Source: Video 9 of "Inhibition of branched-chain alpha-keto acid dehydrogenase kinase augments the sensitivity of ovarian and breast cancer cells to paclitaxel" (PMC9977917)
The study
BCKDK is a mitochondrial kinase that restrains the breakdown of branched-chain amino acids. The authors block it with siRNA or with the chemical inhibitors CMVA and DCBC, and test how cultured cancer cells respond to paclitaxel, a drug that disrupts the microtubules of the mitotic spindle.

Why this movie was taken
It is one of a set of example time-lapse movies used to classify the behaviour of single cells under the drugs. It shows MDA-MB-468 human breast cancer cells given DCBC (100 µM) and paclitaxel (9.5 nM); by the methods, DCBC was given 48 h before paclitaxel. This line was chosen because its cells are flat in interphase, so rounding in mitosis is easy to see. Single panel, label-free transmitted-light view in greyscale, no fluorescent marker. Images were taken every 17 min over a 24 h recording; the stretch shown here is not stated. The supplement gives 1 s of video as 8.5 min of real time. No clock or scale bar is visible.

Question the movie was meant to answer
How do the shape and division of individual cells change over time under the two drugs together?

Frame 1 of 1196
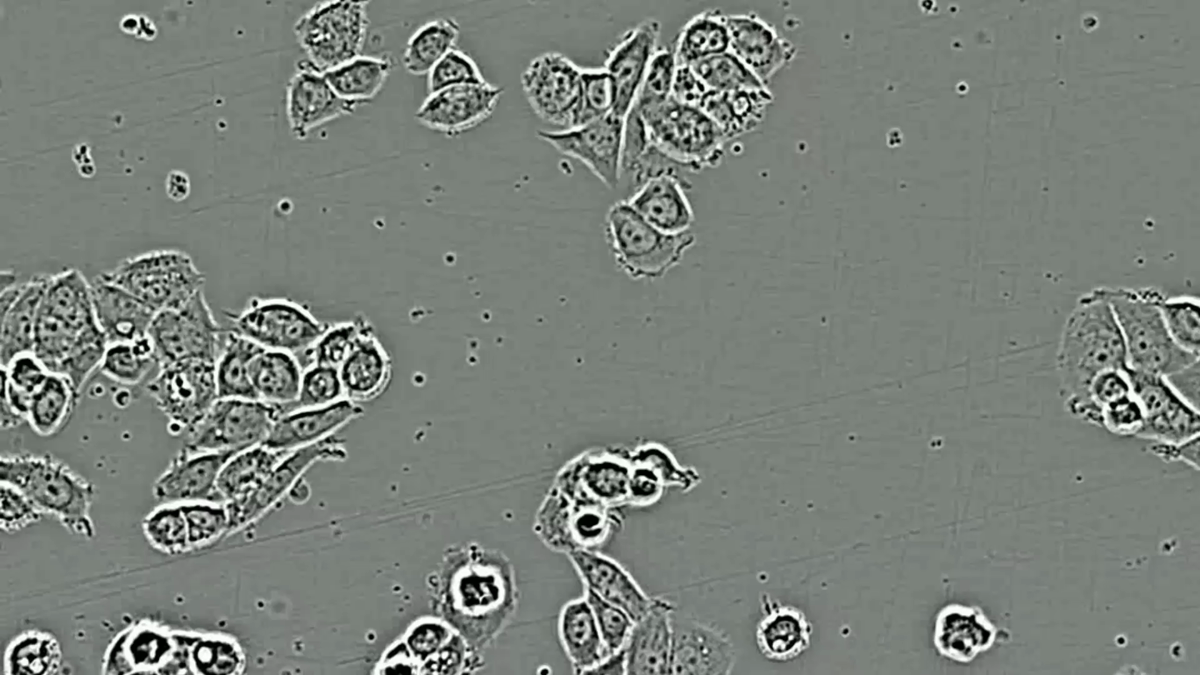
These are MDA-MB-468 breast cancer cells, an epithelial line that grows as adherent islands. In interphase each cell spreads flat on the dish. To divide, it loosens its adhesions, stiffens its cortex and rounds up, the spindle aligns the chromosomes, and two daughters separate and flatten again. Paclitaxel binds and stabilises microtubules, so spindles form badly; in other work, nanomolar doses can hold cells in mitosis through the spindle checkpoint or let them divide chromosomes unequally. DCBC inhibits BCKDK, which should release the brake on branched-chain amino acid breakdown in mitochondria. The recording asks whether cells under both drugs round, divide, exit without dividing, or die.

At this point most cells are in interphase and still attached: they lie flat in islands, with single oval nuclei and dark nucleoli visible in many. A compact pair at the lower edge of the left island shares a straight boundary and is probably two recent daughters, though neighbours could look alike. A few cells are rounded with bright rims, including isolated ones with knobbly outlines; one frame cannot separate mitosis from dying or poorly attached cells. Small round bodies between islands may be remnants of earlier death, but no drug effect can be assigned yet.

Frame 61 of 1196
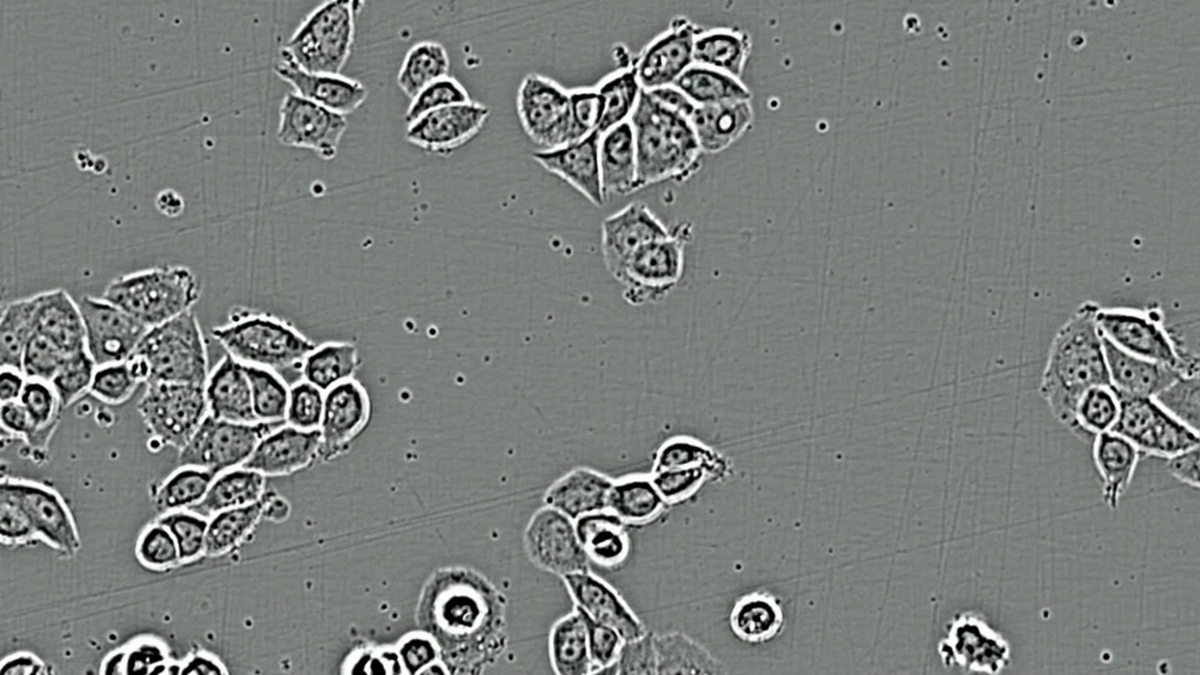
The marked cell at the free right edge of the left island, the authors' example, has not entered mitosis. It was already compact and still holds a nucleus with visible internal structure inside one smooth outline, with no furrow or second daughter. Its neighbours also mostly look interphase, and they are reshaping without breaking contact. The long cell along the island's lower edge has pulled in its extended end and shortened, probably by actomyosin contraction after losing its grip there. The suspected daughter pair remains side by side across its straight boundary, which fits recent division without proving it.

The isolated rounded cells now diverge. The right-hand one has become a lobed, blebbed mass. Apoptosis would do this, but cells in or leaving mitosis can also bleb strongly, so its fate is open. The other has lost its projections and become a smooth sphere, which could be mitotic rounding or simple detachment. The opening image was held still, so these changes arrive as a jump and their order cannot be read. Neither drug can be assigned as the cause.

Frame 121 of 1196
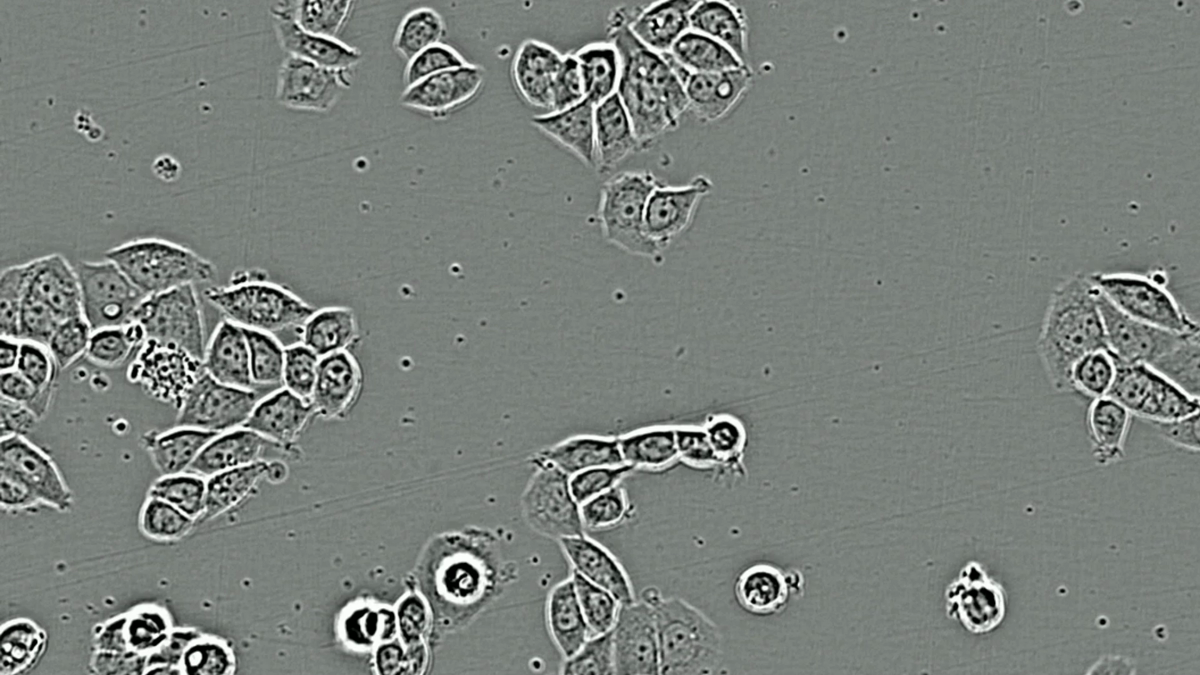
A flat cell inside the left island is now dying, probably by apoptosis. At the last view it lay spread against its neighbours; now its whole surface has broken into dense blebs over a smaller footprint. In other cells, caspases activate ROCK1, and the contracting cortex tears from the membrane to make such blebs. No rounding or division was visible in either view, so it may have died from interphase, although steps in between could have been missed. Neither drug can be assigned as the cause.

The marked cell at the island's right edge remains in interphase, with nucleus and nucleoli visible. The suspected daughter pair has spread flatter, its boundary tilting, as expected of daughters re-adhering. In the central island, a bright rounded cell with dense contents, which lay against a crescent-shaped neighbour, has flattened to show an interphase-like nucleus. Two cells stood there before and two stand there now, so it apparently re-spread without dividing. Its dense interior makes exit from mitosis without division possible; relaxation of a contracted interphase cell would look similar.

The isolated sphere has gained blebs on one side, making early death more plausible, though mitotic cells also bleb. The lobed mass to its right has become more compact.

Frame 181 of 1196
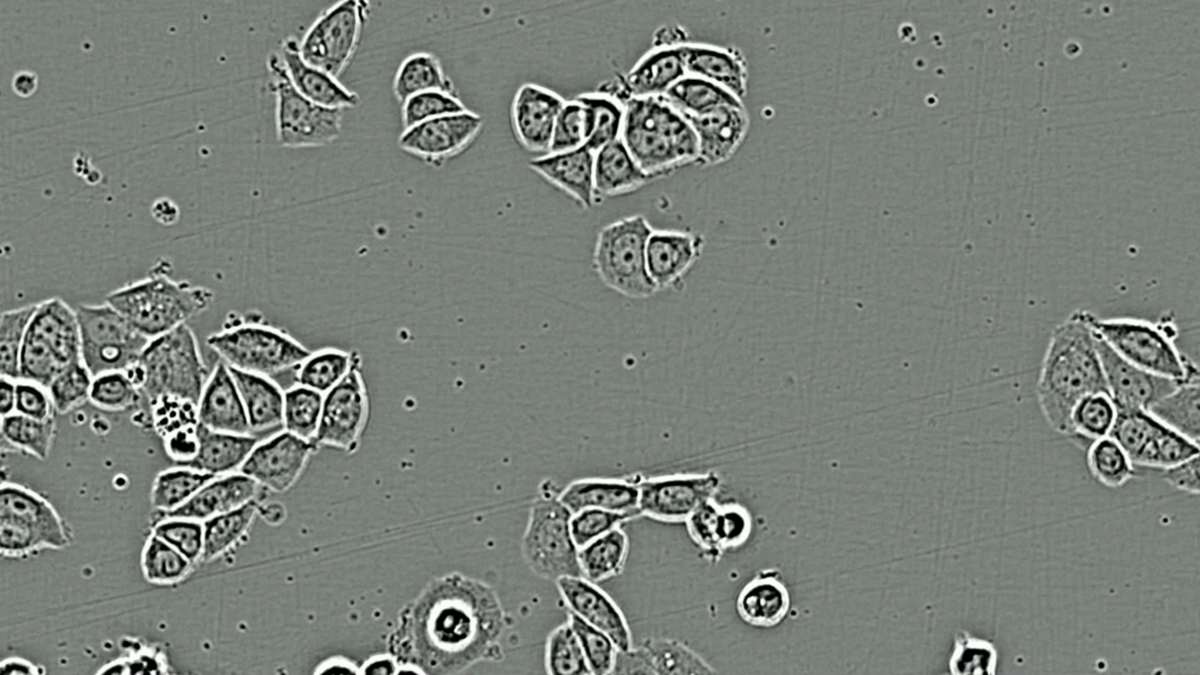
The dying cell inside the left island has moved from blebbing to breaking up: its blebbed sheet has condensed into a small cluster of round bodies with one dense, rounded mass, consistent with late apoptosis. Its neighbours keep their shapes and nuclei and now lie closer around it, so death remains confined to one cell. In other epithelia, neighbours actively close such gaps; here this is only a possibility.

In the central island, the last two cells of the upper row have left the line and sit as a rounded, touching pair, one bright and smooth, the other knobbly. The cell count appears unchanged, so this looks like loss of adhesion, perhaps early death, rather than division.

The marked cell has stretched along the island edge and stays in interphase. The isolated sphere has lost most of its blebs and shifted relative to its neighbours, which implies weak attachment and leaves its fate open. The whole view has also shifted, so cells missing at the lower border have not necessarily died.

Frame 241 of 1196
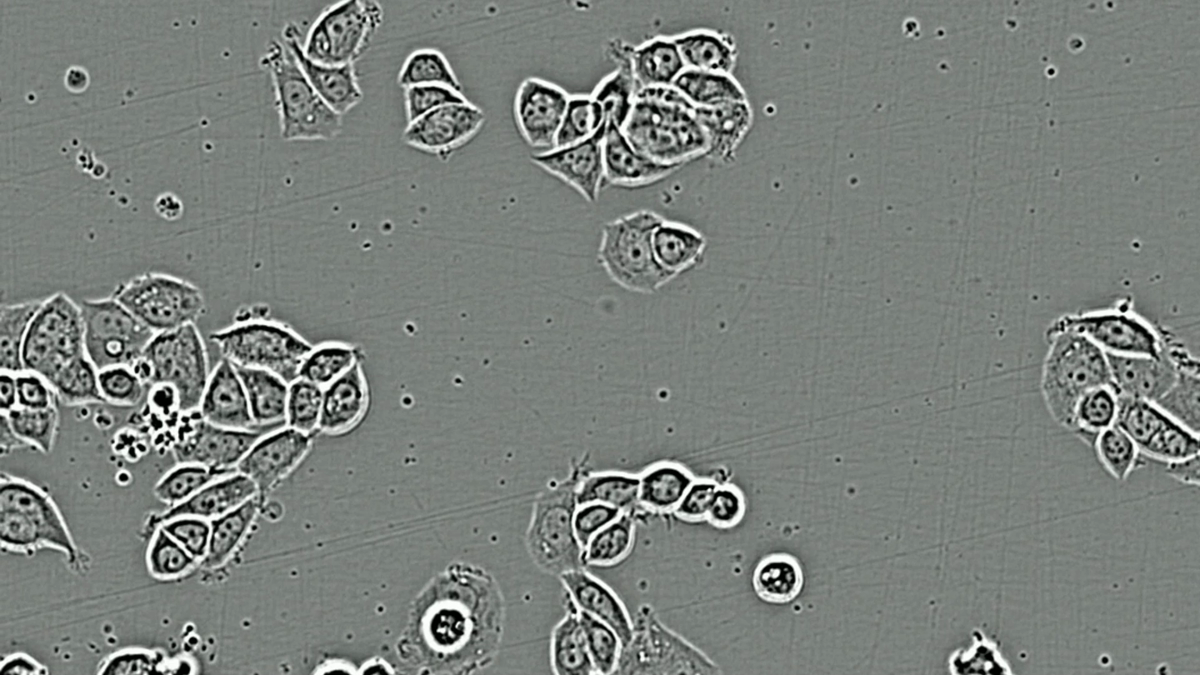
In the central island, the second cell of the upper row is pulling in and rounding. It lay long and flat; now it is short and domed with a bright rim, and fine threads along its lower side are probably retraction fibres, left where its edge withdrew from still-anchored adhesions. Early mitotic rounding would look like this, but its interior still resembles an interphase nucleus and no chromosome plate shows, so simple contraction remains possible.

The rounded pair beside it has rejoined the row and partly flattened, with smooth outlines and clearer interiors. Early death, suggested earlier, now looks less likely; two daughters re-adhering is possible, but the division itself was not seen.

In the left island, the dead cell's remains have scattered into smaller bodies while its neighbours stay intact. The marked cell has shortened and its free edge bulges, but its nucleus persists, so it is not clearly in mitosis. The isolated sphere stays round and has moved further, consistent with weak attachment.

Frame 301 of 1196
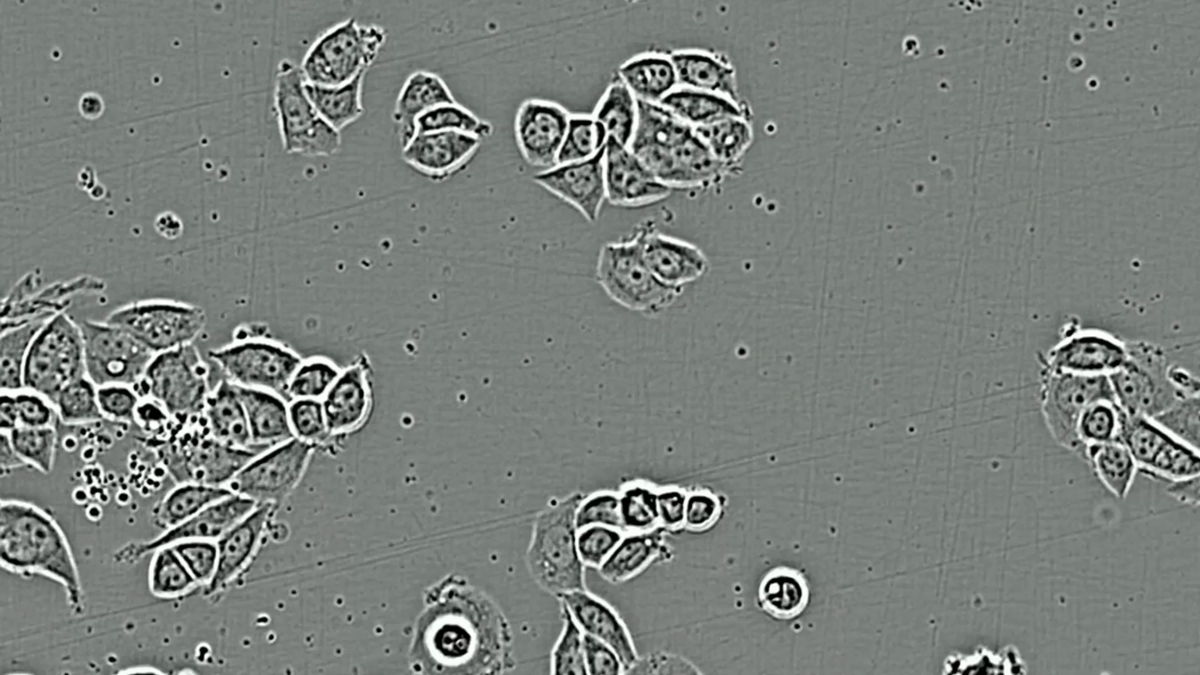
The dead cell in the left island is now completely dispersed: its clustered remains have separated into many small round bodies spread through the gap and against nearby cells. One dense mass stays wedged between neighbours. Those neighbours keep intact outlines and nuclei, so death has not spread. Some bodies overlap living cells, but this view cannot distinguish engulfment from fragments lying on top.

In the central island, the domed cell has narrowed and darkened, yet the upper row still holds four cells. It has therefore produced no visible daughters; the mitotic reading weakens in favour of contraction, though arrest or early death remains possible. Beneath it, a cell has pushed a ragged edge into free space, probably by actin-driven protrusion.

The marked cell has drawn its upper end into a point and keeps its nucleus, so it still looks interphase. Along the island's lower edge, a long cell has extended a frayed tip, showing it can still protrude. The isolated sphere remains round with coarser internal structure, its fate unresolved.

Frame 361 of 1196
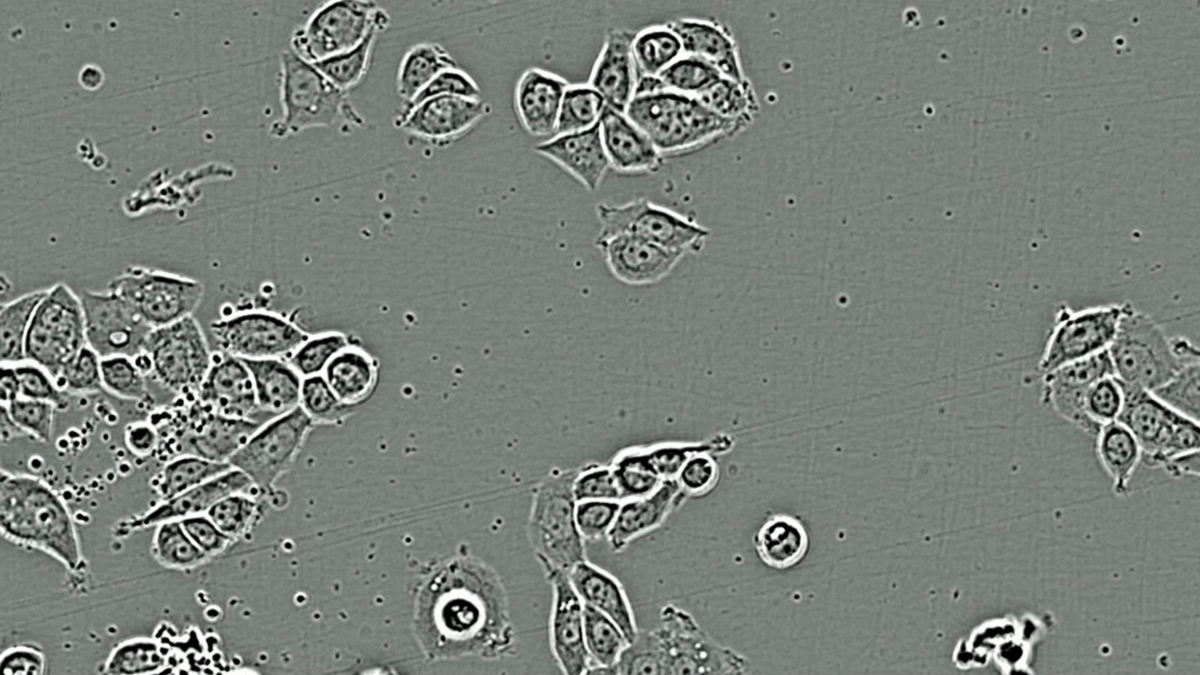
The marked cell at the right edge of the left island has now rounded: it has lost its pointed upper end and become nearly spherical, with a bright rim on its free side. This fits early mitosis, when adhesions loosen and the cortex stiffens, but dark nucleolus-like spots remain and no chromosome plate shows, so it could be prophase or simple contraction. It still touches its neighbours and has no blebs, so nothing points to death.

Elsewhere cells are remodelling without visible division. In the central island, one upper-row cell has stretched a long, tapered process past the rounded end cell, so at least one member of that row can still spread. The doublet below the upper island has rearranged while staying in contact. Beside the suspected daughters, a long cell has shortened into a compact neighbour, which is not a new daughter.

The dead cell's dense mass has slipped from between its neighbours into the gap, making engulfment of that piece unlikely. At the lower left edge, part of a heap of rounded cells has broken into many fine bodies, a second site of death. The isolated sphere remains round, its fate unresolved.

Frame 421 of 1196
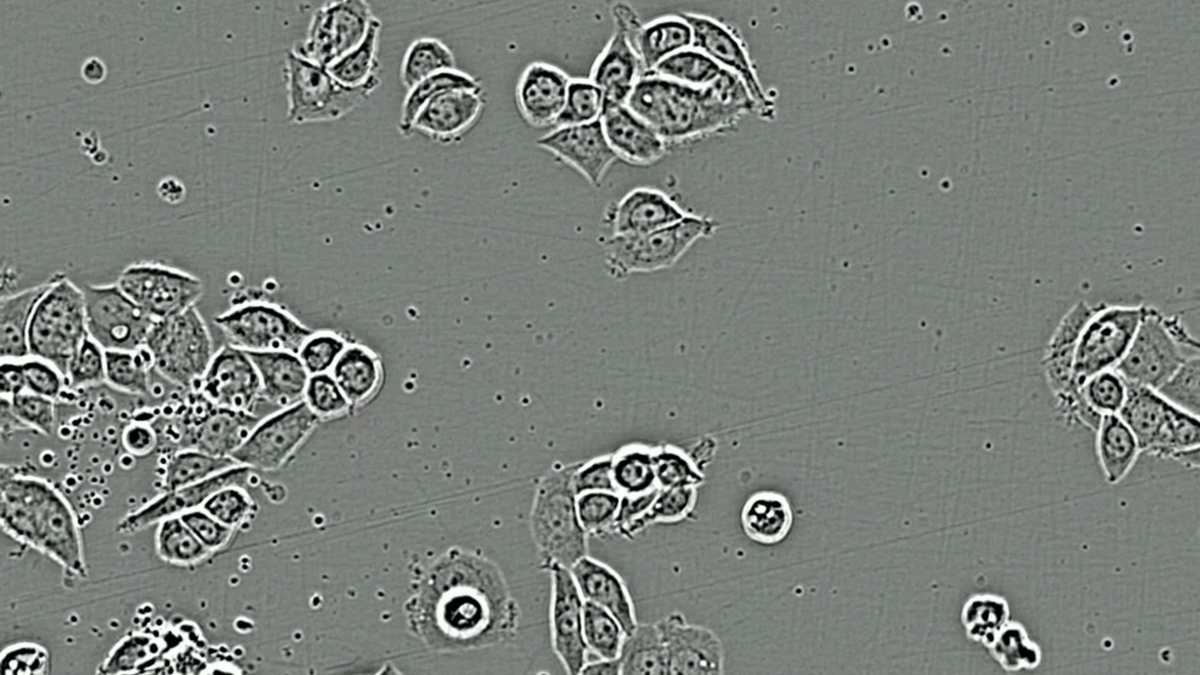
The marked cell shows no advance through mitosis. It has settled against its two neighbours, its sides flattening where they touch, while its free side stays domed. A nucleus-like interior with dark spots persists, with no chromosome plate or furrow. Both neighbours have also become more compact, so the earlier rounding now looks less like prophase and more like shared contraction of this island corner, although a slow mitotic entry remains possible.

In the central island, the long process has been withdrawn, leaving a frayed tip, and the row has bunched into a tight cluster. One member is now strongly rounded with a bright rim. The crowding hides which cell it was, and rounding alone does not establish mitosis. The right island shows the opposite behaviour: its outer cell spreads a thin, ragged sheet, probably actin-driven, so these cells can still protrude.

The lobed mass has resolved into two touching, lobed bodies of similar size. Apoptotic fragments, two separating cells, or the daughters of one blebbing cell could all look like this; the field edge hid most of the preceding hour. The isolated sphere now contains several discrete dark clumps, possibly fragmented chromatin, but without a DNA marker its fate remains open.

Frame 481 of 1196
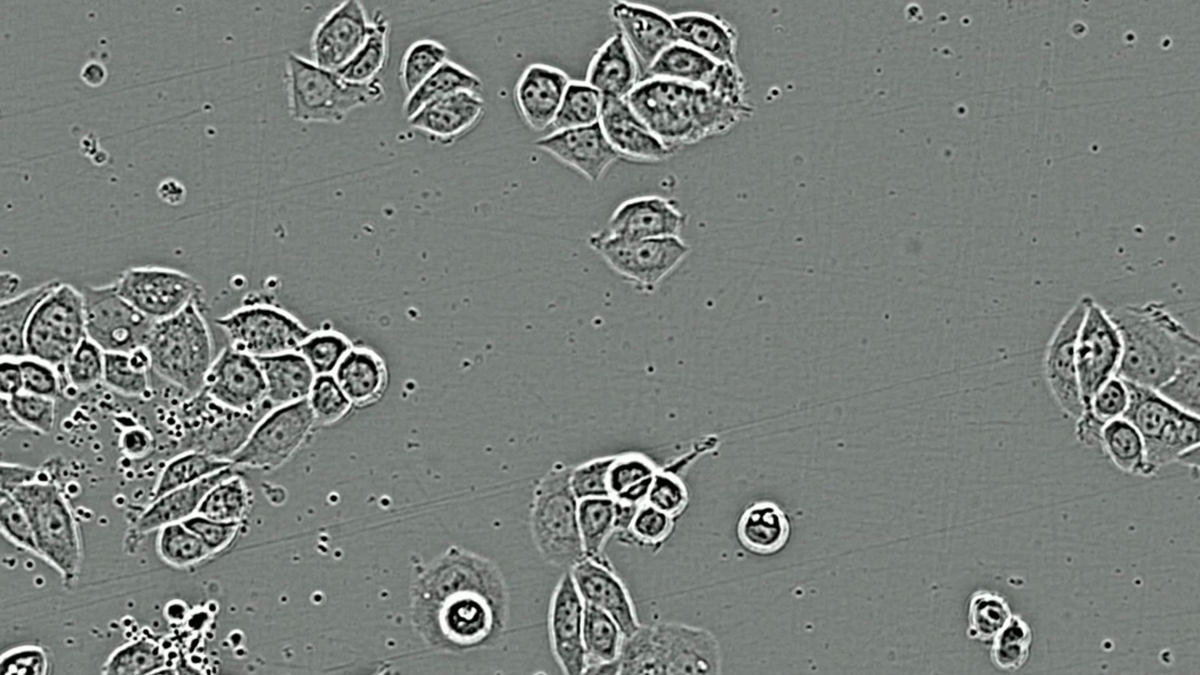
In the central island, the cells at the outer end are losing their spread shape: two that were packed side by side are now separate small spheres. Both were already there, so they are not new daughters, and weakened adhesion with cortical contraction is the simplest reading. The strongly rounded neighbour has dimmed; a line crosses it, but this runs toward the process and is probably an overlapping edge, not a furrow. I called that process withdrawn, but its frayed tip stayed anchored and a thin stalk now joins it to the cluster, as when a cell body retracts from a held adhesion.

The marked cell remains domed and interphase-like. The broken heap at the lower left edge keeps loosening into separate bodies, beside flat cells that are still intact. The two right-hand bodies have become rounder and less bright, with visible interiors, which favours two living cells over apoptotic fragments. The isolated sphere's clumps have coarsened, its fate still open.

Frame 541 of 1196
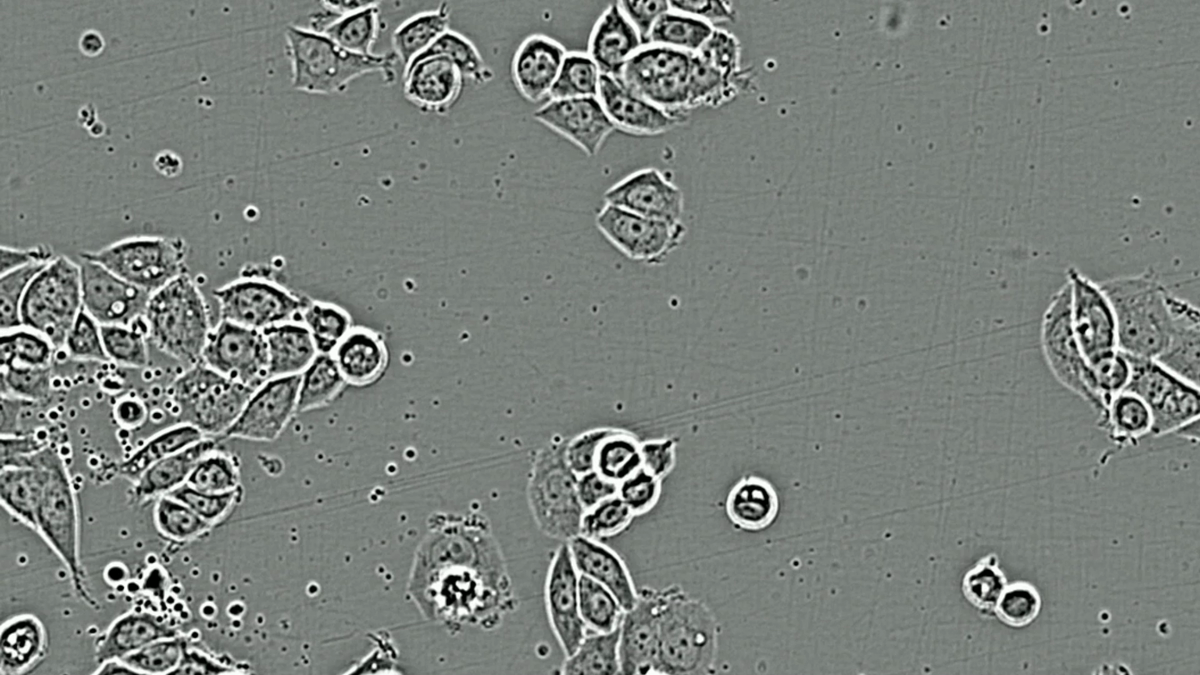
The marked cell is rounding again, and this time alone. Its flattened sides have pulled into a near-sphere with a bright rim all round, while the neighbour below it has re-spread a thin edge into free space. That weakens my earlier idea of shared corner contraction and favours mitotic entry, with loosened adhesions and a stiffened cortex. Its interior looks coarser, but no chromosome plate or furrow shows, so mitosis remains probable rather than established. One cell of the upper trio has also rounded, though a nucleus-like interior persists.

Below the central island, the smooth sphere lying over a flat cell has broken into a ragged cluster of small bodies, probably apoptosis. The flat cell still shows its outline and nucleus, so only the upper cell appears to be dying. In the central row, the anchored process has shortened into the compact end cell, completing its retraction. At the far left, a cell instead draws out a long tapered tail, so adhesion and shape changes still differ from cell to cell.

